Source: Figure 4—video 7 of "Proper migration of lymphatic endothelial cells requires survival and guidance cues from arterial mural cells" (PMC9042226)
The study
The authors film lymphatic endothelial cells (LECs) in the trunk of living zebrafish embryos and use drugs, transgenes and cell ablation to test which cells and signals influence their movement from the horizontal myoseptum (HM).

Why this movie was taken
To look at LEC protrusions when the chemokine receptor Cxcr4 is blocked. The embryo is Tg(fli1a:lifeact-EGFP);Tg(kdrl:mCherry), treated with 20 µM AMD3100, a Cxcr4 inhibitor, added at 51 hours post fertilization, after LECs have reached the HM. Lifeact-EGFP marks actin in endothelial cells, including LECs; kdrl:mCherry marks blood vessels. The colours are not stated in the caption; most likely black on a light background is lifeact-EGFP and magenta is kdrl:mCherry. One panel, a zoomed-in view of confocal stack projections. The printed clock (h:min:s) runs from 00:36:51 to 12:53:51, with about 21 min between distinct frames; its zero point is not stated. Scale bar 50 µm. A separate movie shows an untreated control.

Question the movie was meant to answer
How do LECs behave over time with Cxcr4 inhibited, and how many protrusions do they form, where and in which directions?

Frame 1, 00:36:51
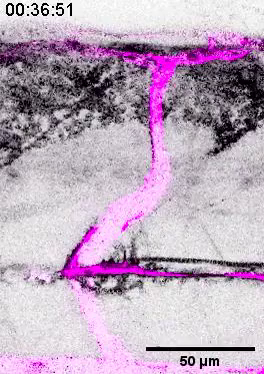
Lymphatic endothelial cells (LECs) here are at a waypoint. In zebrafish, they leave the posterior cardinal vein, gather at the horizontal myoseptum (HM) as parachordal LECs, then move dorsally and ventrally along arterial intersegmental vessels to build the trunk lymphatics. Vegfc drives their emergence, and earlier work implicates Cxcl12 made along the HM and arteries, read by Cxcr4 on LECs. Because AMD3100 was added after LECs arrived, this movie asks whether they still need Cxcr4 to extend protrusions, choose the vessel and leave.

The kdrl:mCherry-labelled intersegmental vessel forms a continuous tube from the axial vessel, probably the dorsal aorta, to the dorsal longitudinal anastomotic vessel. At the HM, an mCherry-positive, lifeact-edged process, most likely a LEC retaining kdrl reporter, bends at a hinge: one arm already lies about 25 µm up the vessel's flank, while the other follows the HM. Along the HM arm, lifeact-rich, mCherry-poor processes form short dorsal spikes and a ragged ventral tuft. So actin protrusion and a first step onto the artery are already under way, with nothing clearly descending. A venous sprout could look similar. A straight, smooth lifeact-positive strand just dorsal to the HM arm may not belong to these cells. The mottled dorsal lifeact-channel signal does not outline vessels and is probably non-lymphatic. One frame cannot show any effect of the drug.

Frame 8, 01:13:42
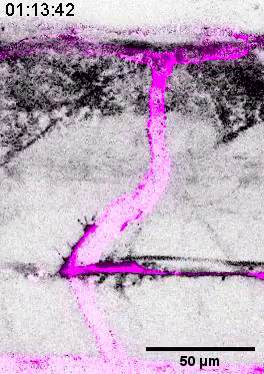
Actin-based protrusion continues in the presence of the Cxcr4 inhibitor, but without clear migration. The lifeact- and mCherry-positive arm on the flank of the intersegmental vessel, the stronger LEC candidate, now bears a fan of filopodia about 4–5 µm long at its dorsal end, with finer spikes nearer the HM. These point dorsally and outward into the tissue rather than only along the vessel, yet the cell's end has barely advanced in 37 minutes. Probably the cell is probing its surroundings without gaining lasting traction.

Meanwhile, the dorsal spikes beside the HM process have largely gone and the ventral tuft has rearranged, with one projection extending ventrally. Such turnover suggests that actin assembly still works, perhaps sustained by Vegfc–Vegfr3 signalling. Whether protrusion number or guidance is altered needs the control.

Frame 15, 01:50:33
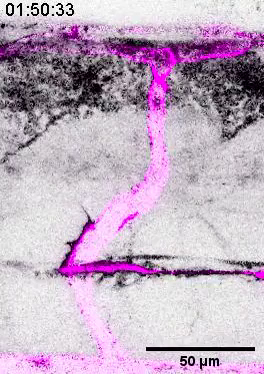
The LEC candidate on the vessel's flank is consolidating its protrusions without yet turning them into migration. The fan of short filopodia at its dorsal end has given way to one dominant spike, about 10 µm long, with a thicker, lifeact-rich base. A second, shorter spike leaves its outer edge nearer the HM. The long spike points dorsally but away from the vessel wall, while its base has advanced by no more than a micrometre or two. Actin polymerisation and bundling therefore persist in the presence of the inhibitor. Probably the spike lacks the adhesion or directional bias needed to pull the cell along the artery, though cells can also pause like this without a drug.

Below the HM, the ventral projection has retracted and the tuft is more compact, so that extension was exploratory too. At the top, the intersegmental vessel narrows near its dorsal junction, perhaps as its endothelial cells or lumen change shape; this needs no LEC involvement.

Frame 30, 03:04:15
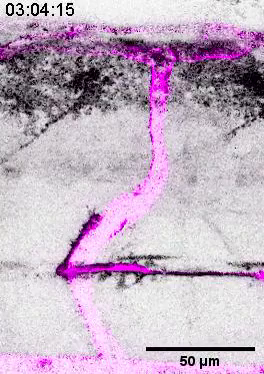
The LEC candidate has made its first small advance along the intersegmental vessel while giving up its longest protrusion. By about halfway through the interval, the long spike had been replaced by two short ones. Now only a stubble of filopodia, 2–4 µm long, caps a broader, lifeact-rich end lying roughly 4–5 µm further dorsally, and the outer spike nearer the HM has gone too. The cell has probably redistributed actin and cytoplasm into a blunt leading end that hugs the vessel. Some forward movement is thus possible with the inhibitor present, although a few micrometres in 74 minutes could be elongation rather than migration, as the cell's other end stays anchored at the HM.

Below the HM, the tuft still remodels into short, looped ventral projections without sending a cell down the vessel.

The vessel's narrowing at its dorsal junction has reopened, so it was transient, consistent with endothelial rearrangement or changing lumen filling rather than lasting regression.

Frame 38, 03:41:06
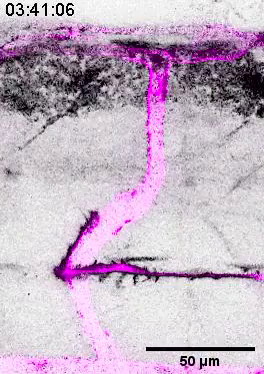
The LEC candidate has stalled again on the intersegmental vessel while actin protrusion spreads along its HM arm. Its dorsal end still carries short filopodia and one fine, faint one about 7–8 µm long, angled dorsally and outward from the vessel wall, and the flank arm is only about 2 µm longer, close to the limit set by tissue drift. The hinge at the HM has not followed the tip, so the earlier small advance looks more like elongation than migration.

Along the HM, the looped ventral tuft has resolved into separate spikes, several near where the mCherry-rich process tapers into the thin strand, and fine spikes now line its previously smoother dorsal edge. Protrusions therefore arise dorsally and ventrally with no clear bias. One reading is that, with Cxcr4 inhibited, the cell can still build filopodia but lacks a cue to stabilise them on one side; a normal exploratory pause would look similar. The flank and HM arms share the hinge, so they may be one cell or two joined cells.

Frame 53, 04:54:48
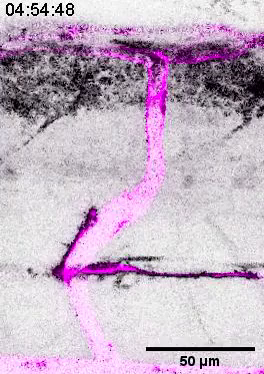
The LEC candidate remains stalled on the intersegmental vessel and is becoming less protrusive rather than re-engaging. Its dorsal end has advanced no more than 1–2 µm in 74 minutes, has narrowed and has lost most of its outward filopodia, leaving a few fine spikes lower on the flank; the hinge has not moved. Along the HM, the spikes near the taper are mostly gone while the looped ventral tuft persists, so the apparent spread of protrusion was transient. Actin is still turning over, but nothing is stabilised into a path up or down the vessel. Cxcr4 loss could cause this, as could an ordinary quiet phase.

Small lifeact-positive specks now lie about 7–15 µm beyond the hinge, on the HM's opposite side. They could be a thin process or fragments; no connection to the hinge is clear.

In the dorsal vessel, a lifeact- and mCherry-rich thickening has shifted ventrally by about 5 µm and a transverse mCherry band has sharpened, probably reflecting endothelial rearrangement within the wall.

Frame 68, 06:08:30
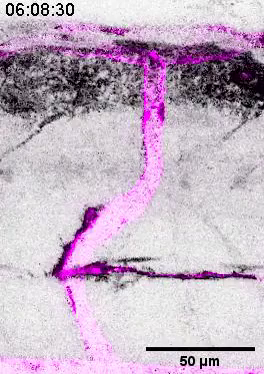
The LEC candidate is redistributing its contents rather than migrating. Its flank arm has thickened and gained lifeact signal, and its dorsal end has swollen into a broad, actin-rich cap that spreads onto the vessel wall, mostly in the second half of the interval. That end has advanced no more than 1–2 µm and the hinge has stayed at the HM. Meanwhile, the mCherry-rich bulk of the HM arm has gathered toward the hinge, leaving a thinner outer stretch, so cytoplasm is probably shifting within one cell or between two joined cells. The ventral tuft persists but is more diffuse, with no stable leading process.

A lifeact- and mCherry-positive streak about 12 µm long now lies on the vessel just ventral to the hinge. It could be a LEC process starting ventrally, but no clear link to the hinge makes a thickening of the vessel's own endothelium equally plausible. The dorsal wall thickening has again shifted ventrally, by about 3–5 µm, showing that such endothelium moves under the inhibitor.

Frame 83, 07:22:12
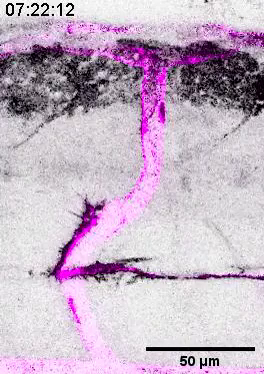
The LEC candidate has turned its blunt cap back into an exploratory front without making a clear climb. By halfway through the interval, spikes had emerged from the cap, along with one on the outer flank. The flank spike then shortened, while the dorsal end became a fan of filopodia about 4–7 µm long, pointing dorsally, away from the vessel and toward its wall. The cell body behind them advanced only about 2 µm, and the hinge stayed at the HM. Renewed actin assembly thus spreads in several directions, perhaps without a stabilising cue, though the drug cannot be blamed from this movie alone.

Along the HM, the arm near the hinge has become thicker and more lifeact-rich, and its ventral tuft has shortened into small spikes.

The streak below the hinge slid ventrally about 5 µm in the first half, then stopped. Because it moved away as a unit with no visible link to the hinge, I now favour vessel endothelium over the LEC process I raised earlier.

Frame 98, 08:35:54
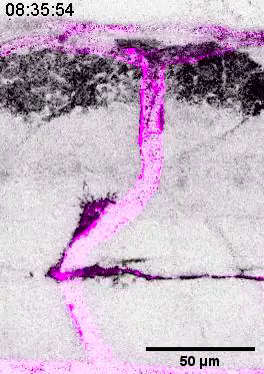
The LEC candidate is now shifting its body dorsally along the intersegmental vessel, not just probing. Its lifeact- and mCherry-rich bulk has gathered into a wedge at the dorsal end, while the flank nearer the HM has drained to a thin strand still joined to the hinge. The front began broadening in the first half of the interval and now spans roughly 15 µm, fringed with short filopodia and one longer outer spike of about 8 µm; its vessel-side edge has advanced about 5 µm. On the way, a fine spike about 10 µm long shot outward from the lower flank, away from the vessel, and vanished without the cell following it. The cell has probably pushed cytoplasm forward against its rear attachment, so Cxcr4 inhibition does not abolish forward movement here, though it could still slow it. I therefore soften my earlier reading of redistribution without migration.

Along the HM, the ventral tuft is reduced to faint remnants. Below the hinge, the streak has stretched ventrally into two foci, and dorsally, kdrl-bright wall extends further ventrally; both fit rearranging vessel endothelium.

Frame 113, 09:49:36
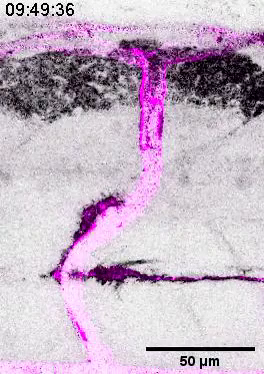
The LEC candidate on the intersegmental vessel is moulding itself to the vessel's curve and still edging dorsally, while the HM arm pulls away from it. The vessel-side edge has crept only about 3–4 µm further. A single outer spike, about 6 µm long, still stands at mid-interval but is then lost, and the end is now a rounded, lifeact-rich cap with filopodia of mostly 1–3 µm, consistent with closer adhesion to the vessel wall.

The HM arm's bulk has withdrawn roughly 10 µm from the hinge, already under way by mid-interval, leaving a thin, broken mCherry-positive bridge across the vessel. This now favours two LECs loosening a shared contact over one cell redistributing its cytoplasm, though one stretched cell remains possible. The withdrawn bulk has regrown ventral spikes, so its quiet phase was not permanent under the inhibitor. The hinge itself extends a short spike toward the specks across the HM.

In the vessel, the ventral streak and dorsal wall thickening have both shifted ventrally by about 4 µm, consistent with continued endothelial rearrangement.

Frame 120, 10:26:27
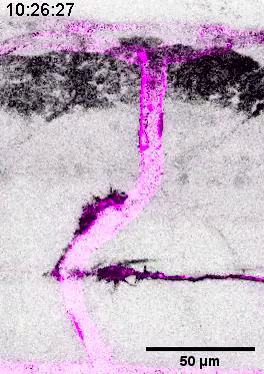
The LEC candidate on the intersegmental vessel has returned to probing while its body keeps edging dorsally. Filopodia about 2–5 µm long again fringe its cap, pointing mainly dorsally and outward from the vessel, so the smoother front seen before was a phase rather than stable adhesion. The vessel-side edge has gained only 1–2 µm, near the limit set by tissue drift, but the rear of the bulk has moved up about 3 µm, leaving a longer thin tether to the hinge. Probably the cell is drawing its contents forward against that rear attachment.

Along the HM, the other bulk has withdrawn a further 3 µm or so, yet a thin mCherry-positive bridge still spans the vessel, so the contact is stretched rather than broken. This bulk now bears ventral spikes, a ventral loop about 5 µm across and a short dorsal spike. Actin assembly thus continues under the inhibitor on both sides, without a single dominant leading process.

In the vessel, the ventral streak and the lower edge of the dorsal thickening have stopped moving ventrally, so endothelial rearrangement there has paused.

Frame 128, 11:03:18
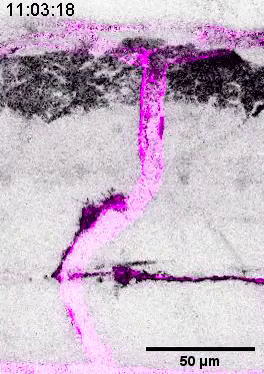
The LEC bulk along the HM is pulling away from the intersegmental vessel and shedding protrusions. Its vessel-side edge has withdrawn about 7–8 µm, and the cell has rounded into a compact, lifeact-rich knot. The ventral loop and most spikes have gone, leaving specks below the bridge that may be retraction remnants. A thinner, straighter mCherry-positive strand still links it to the hinge, as expected if contraction is stretching a persistent contact. This fits two LECs drawing apart, but one stretched cell is not excluded. Cxcr4 inhibition might weaken attraction to the vessel; only the control can test that.

The LEC candidate on the vessel's flank has essentially stalled: its front has not clearly advanced, its filopodia remain about 2–4 µm long, and its rear has drawn up only about 2 µm, lengthening the tether.

In the vessel, the kdrl-bright dorsal wall reaches about 5 µm further ventrally as its sharp transverse edge fades, so rearrangement has resumed there. The ventral streak has shifted about 2–3 µm back dorsally.

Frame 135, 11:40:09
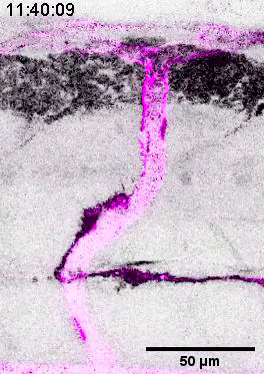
The LEC bulk along the HM has re-spread rather than continuing to round up and detach. Its compact knot has become a spindle tapering both ways along the HM, and the strand toward the hinge is thicker and richer in lifeact over its outer part. The bulk's centre still lies about 3 µm further from the hinge, so the cell is probably reloading the stretched contact with actin while its body stays back. A short ventral tuft persists, again without a dominant leading process. The rounding I linked to withdrawal was therefore transient, and weakened attraction to the vessel need not explain it.

The LEC candidate on the vessel's flank remains stalled. Its front has not advanced beyond tissue drift, and its filopodia have thinned to short stubs plus one or two fine spikes about 4 µm long. The hinge has blunted, losing its pointed outer tip.

In the vessel, the ventral streak has shortened and shifted about 3–4 µm ventrally, reversing its last move, while the dorsal wall's kdrl-bright lower stretch has faded, so endothelial rearrangement goes back and forth.

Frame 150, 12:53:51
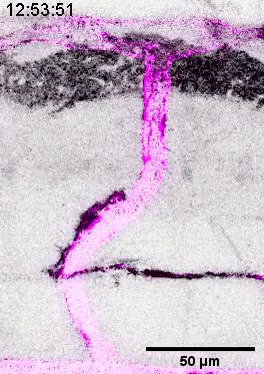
The LEC bulk along the HM is moving away from the intersegmental vessel and slimming as it goes. Its centre has moved about 11 µm further from the hinge, mostly in the second half of the interval. The spindle is now a narrow, lifeact-rich rod, and its ventral tuft is reduced to a detached-looking speck left behind. A thin mCherry-positive bridge still joins the hinge, so contact stretches without breaking. The re-spreading I read against detachment was probably a step in this movement. Weakened attraction to this vessel is again possible but unproven; the cell could equally be migrating along the HM toward the next vessel, since its thin arm runs on in that direction.

The LEC candidate on the vessel's flank has not climbed. Its front has lost its filopodia and narrowed, while fine spikes have appeared on the thickening tether near the hinge, which has regrown a pointed outer tip. Probably actin is shifting rearward.

The ventral streak has dimmed and moved about 4 µm ventrally. Over 12 hours under the inhibitor, LECs kept protruding and the flank arm roughly doubled in length, from about 26 to 49 µm, but its rear stayed at the HM and no LEC visibly completed departure along the vessel.

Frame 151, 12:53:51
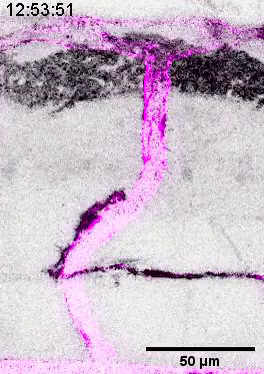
The lymphatic endothelial cells show no new behaviour here: the clock still reads 12:53:51 and the cells are unchanged, so this is the last time point repeated. The stillness does not mean that protrusion or migration has stopped.

This final state does refine one point. The bridge to the hinge carries lifeact signal along much of its length, not just mCherry, so it is probably a living, actin-containing contact rather than a passive remnant. The faint lifeact-positive streak just dorsal to it is not a new protrusion: it lies where the smooth strand along the HM has been since the start, and is what remains of that strand after it shortened and faded. Its cell of origin is unclear.

With Cxcr4 inhibited, the cells end the movie still joined across the vessel, with fine spikes near the hinge and few elsewhere. That fits protrusion without sustained guidance along the artery, but attributing it to lost Cxcr4 signalling requires comparing protrusion counts and directions with the untreated control.

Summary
Trunk LECs pause at the horizontal myoseptum (HM), then normally migrate along arterial intersegmental vessels; earlier work implicates Cxcl12–Cxcr4 in guiding them. Here, with Cxcr4 inhibited, two joined LEC candidates (possibly one stretched cell) kept remodelling actin at a vessel–HM crossing.

- 00:36–04:54: Filopodia formed and withdrew on the vessel-flank arm and below the HM, while the flank arm, already about 26 µm long, crept about 9–10 µm further.
- 06:08–07:22: Lifeact-rich cytoplasm gathered in the flank arm, whose end became a cap, then a fan of filopodia.
- 08:35–10:26: This bulk shifted dorsally, leaving a thin rear tether, while the HM bulk withdrew from the hinge.
- 11:03–12:53: The flank cell stalled and lost its front filopodia. The HM bulk rounded, re-spread and moved further away along the HM.

Overall the flank arm grew from roughly 26 to 49 µm, about 2 µm per hour, although its rear stayed at the HM. Endothelium in the vessel wall also rearranged.

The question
The movie answers partly. LECs under the inhibitor still form protrusions, usually several short ones at once (about 2–8 µm, maximum about 10 µm at 01:50:33 and 07:59:03). They arise at the flank cell's dorsal end (07:22:12, 11:03:18), on its lower flank (07:59:03) and on the HM arm, more often ventrally (03:41:06). The flank filopodia point dorsally, outward and toward the vessel. At 12:53:51, the few remaining spikes are mainly near the hinge. The flank cell elongates along the vessel but does not leave the HM, and no LEC visibly descends. Protrusions overlap in projection, so exact counts are unreliable. In the untreated control film, a flank LEC that starts higher, about 55–60 µm from the HM, climbs over 60 µm more, to near the dorsal vessel, within about 9 hours, while its HM arm shortens toward the vessel. It too bears many spikes in several directions, so slower advance is the clearer difference. One vessel in each film cannot prove that the drug causes it.

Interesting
1. Persistent tether. The two bulks separate, yet an actin-containing bridge still joins them at 12:53:51. It could transmit tension and hold back the flank cell. I am confident of the apparent link, unsure of its function. In the wider film of this embryo, the HM process also reaches the next vessel: its far end falls short of that vessel at about 06:08, then re-extends across it by the end. The HM bulk may therefore be migrating along the HM rather than only retreating. Test with membrane and nuclear labels, then laser-cut the bridge and measure recoil and migration.

2. Moving vessel endothelium. The ventral streak ends about 14 µm further ventrally than at 07:22:12, and the dorsal wall thickening moves ventrally by about 18 µm between 03:41 and 11:40. Endothelial cells may be migrating. In one study, cells of venous intersegmental vessels moved against flow but those of arterial ones did not (PMC6294260), so ventral movement in an artery would be unexpected. Displacement is fairly certain; flow direction is unknown. Track nuclei with flow imaging, with and without the drug.

3. Changing reporter balance. The HM process starts mCherry-rich and ends lifeact-dominated. Residual kdrl reporter might be fading as lymphatic identity matures, but actin concentration, bleaching or overlay saturation could explain it. Confidence is low. Quantify separate channels alongside a prox1a or lyve1b reporter.

